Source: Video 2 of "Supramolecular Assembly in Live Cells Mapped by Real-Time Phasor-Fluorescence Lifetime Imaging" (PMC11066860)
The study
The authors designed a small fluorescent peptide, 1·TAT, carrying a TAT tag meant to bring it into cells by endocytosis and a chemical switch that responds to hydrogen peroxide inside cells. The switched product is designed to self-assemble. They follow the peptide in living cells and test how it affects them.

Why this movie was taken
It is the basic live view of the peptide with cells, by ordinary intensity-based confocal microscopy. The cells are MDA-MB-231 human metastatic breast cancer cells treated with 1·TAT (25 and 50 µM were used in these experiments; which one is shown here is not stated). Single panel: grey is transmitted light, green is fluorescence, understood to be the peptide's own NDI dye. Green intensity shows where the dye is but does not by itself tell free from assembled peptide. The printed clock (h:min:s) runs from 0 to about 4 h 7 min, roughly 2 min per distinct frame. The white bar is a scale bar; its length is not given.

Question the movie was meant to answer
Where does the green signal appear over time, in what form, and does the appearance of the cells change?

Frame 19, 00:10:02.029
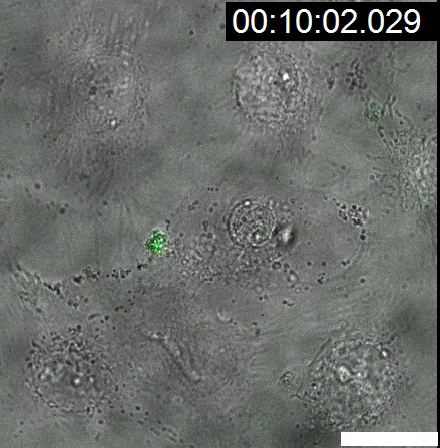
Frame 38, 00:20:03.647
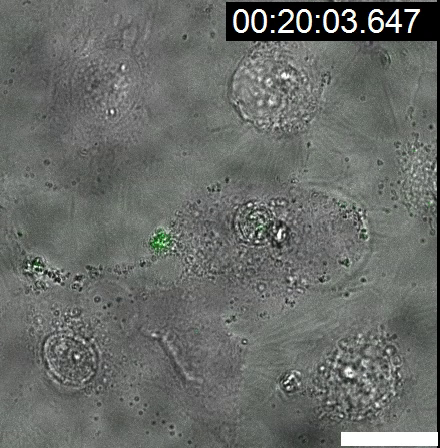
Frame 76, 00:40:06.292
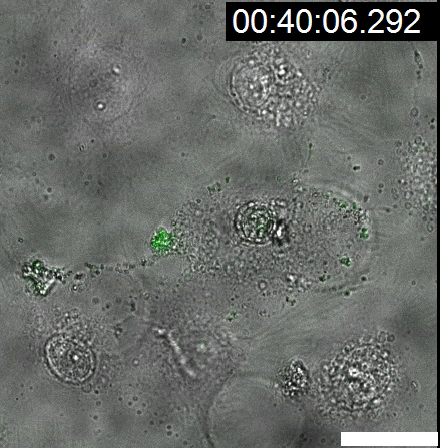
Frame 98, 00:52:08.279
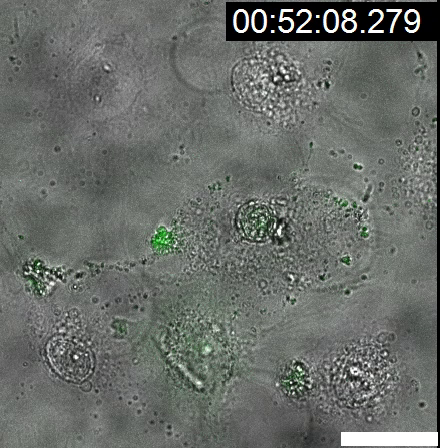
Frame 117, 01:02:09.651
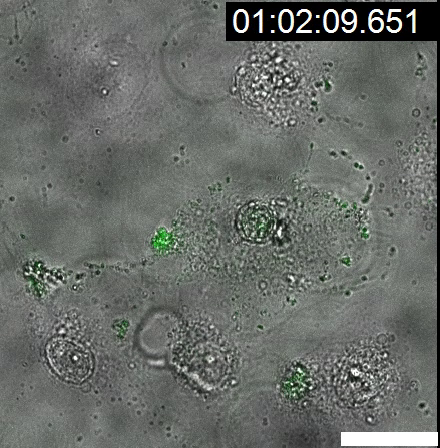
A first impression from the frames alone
Three cells fill with dye above the medium level, then empty within minutes while their neighbours never overshoot. Seen: diffuse NDI signal in these three cells climbs past the medium haze, peaks, and is gone within roughly 10-20 minutes. The fixed clusters stay bright, so focus loss or bleaching is unlikely. The central and lower-left cells lose exclusion without visible overshoot. Inference: peptide enters by a small leak and is held by soluble polyanions (RNA, ATP, proteins), which escape when the leak widens. The signal could instead be brightened by cytosol and then quenched on assembly or by a chemical change. The brief high-concentration phase may be when the switch meets intracellular peroxide, so most intracellular exposure could last only minutes.

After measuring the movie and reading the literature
Peptide floods a few cells, then partly drains
In one field, 4 of 33 cancer cells that at first kept a fluorescent peptide out filled with it to about 1.3-1.7 times the level in the surrounding fluid and then lost the excess within about 4-10 minutes, while the other cells filled only partly or stayed dark.

Two tests the claim needs are missing or unfavourable. There is no second dye, z-stack or non-assembling time-lapse, so membrane leak and loss of contents are inferred. And in the one independent field (Video 3), 0 of 19 cells overshoot strongly; 9 of 19 rise and fall by more than medium noise, but only one, at 1.14x, clearly exceeds the medium.

What is seen in the original field is firm. Every cell starts as a dark hole in fluorescent medium. The far-right and lower-right cells fill from near zero at 2-4 min, peak at 16 min and lose the excess by 20-22 min. The cell below centre stays dark to 38 min, peaks at 54 min and is down by about 64 min. The lifetime movie of the same field gives peaks of 132, 110 and 121 against medium of 75-90, then 54-61. The true overshoot is 1.3-1.6x, and the cells do not empty: they settle near 0.7x medium, like neighbours that never overshoot. In the whole field 4 of 33 cells overshoot (3 under stricter references), 16-19 fill without it and 10-13 stay dark. Medium and neighbours are steady at the peaks, so lamp, bleaching and global focus are unlikely causes.

Lifetime colours help. In the three cells sampled, pixels stay in the unassembled class at peak and afterwards, while a cluster nearby is classified as intermediate or assembled. Quenching by assembly is therefore unlikely. Brightening by cytosol is less likely, because lysate leaves the lifetime unchanged, but broad classes cannot exclude it.

The best account is membrane failure, inflow from the medium, a brief hold above medium, then loss. The cell below centre turns granular as it fills and blebs as it drains. What holds the peptide is unknown: RNA and proteins, or membrane potential, would both fit. A related yeast study saw lifetime fall on nucleic-acid binding, which is not visible here. No dye pulse was found around the draining cell. The idea that peroxide switching occurs in this phase is untested.

The paper does not describe these events. Figure 4 shows this field between the peaks; Figures 3, 5H, S45 and S65 are endpoints, although S65 does show that some dying cells admit DAPI. Peptide flooding after membrane damage is known, nearest in E. coli. New is only the rise above medium and partial draining in a minority of human cells, in one field.

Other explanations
1) Dye brightened by cytosol, then normal as cytosol washes out. For: a 1.5x change could fit inside the broad monomer class. Against: lysate shows one unchanged locus. About 15%. Deciding test: exact lifetimes per cell; not available (display colours only).
2) Quenching by assembly causes the fall. Against: no class change, shared 0.7x plateau. Wholly dark aggregates not excluded. About 5%.
3) Cell leaves the imaged plane. For: autofocus on every frame, early focus shift; granulation and shape change during draining. Against: brighter-than-medium signal needs a truly brighter cell, and medium and neighbours are steady. Under 5% for the rise, about 10% for the fall. No z-stack, so untestable. It applies more strongly to the weak falls in Video 3.
4) Endosomes bursting and releasing stored peptide. For: the paper's endosomal uptake and distorted endosomes (Fig. 3F-I). Against: cells dark with few puncta before filling. About 10%.
5) Membrane-potential-driven accumulation of a cationic peptide, lost on depolarisation. Fits equally well; untested. About 25% as the holding mechanism.
6) Light-induced membrane damage as trigger (PMC3056768, abstract only). Explains breakage, not overshoot. Untestable here.
7) Autofluorescence of dying cells. Unlikely: signal then drops below medium with the cell still in place.
Percentages for 5 and 6 overlap with the main explanation.

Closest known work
Nearest opened: PMC11292251 (passages read): rhodamine-R9 on single E. coli; calcein leaks, then peptide rises strongly in the cytosol. Same: arginine-rich peptide floods a cell after membrane damage. Differs: bacteria; no draining in the passages read.
PMC5333355 (passages read): FITC-PuroA on Candida with lifetime imaging; binds nucleic acid, membrane fails 25-45 min later. Same: live lifetime imaging. Differs: lifetime falls on binding, which here it does not visibly do; this weakens the nucleic-acid-binding reading.
PMC8880245 (passages read): defensin on E. coli; abrupt GFP loss with Sytox entry, variable timing. Differs: peptide not followed.
PMC6338858 (abstract only): LL-37 floods E. coli and stays bound; opposite outcome to draining.
PMC3056768 (abstract only): light plus TMR-TAT disrupts membranes.
LEFT AS NEW: the rise above medium followed by loss, at unassembled lifetime, in a minority of human cells. Seven keyword searches; not exhaustive.

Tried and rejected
Global gain, focus or bleaching: rejected. Assembly quenching: no class change. Dye pulse around the draining cell: ring 0.89-0.99x, no clear pulse; does not support efflux, though 2-min sampling may miss it. A check footprints of the two right-hand cells merged with medium and are discarded. Video 6 bright areas at 2-6 min are medium gaps, not cells. Manual seeds 33 and 34 of a check not counted (duplicate; beside the scale bar). A possible fifth cell at the lower-right corner of Video 6 (24-30 min) touches the scale bar and is not counted. Video 3 area detector found no overshoot before 75 min; the per-cell test found mild rise-and-fall only. In Video 3, values above 1.2x after 60 min are slow late accumulation, not the transient.

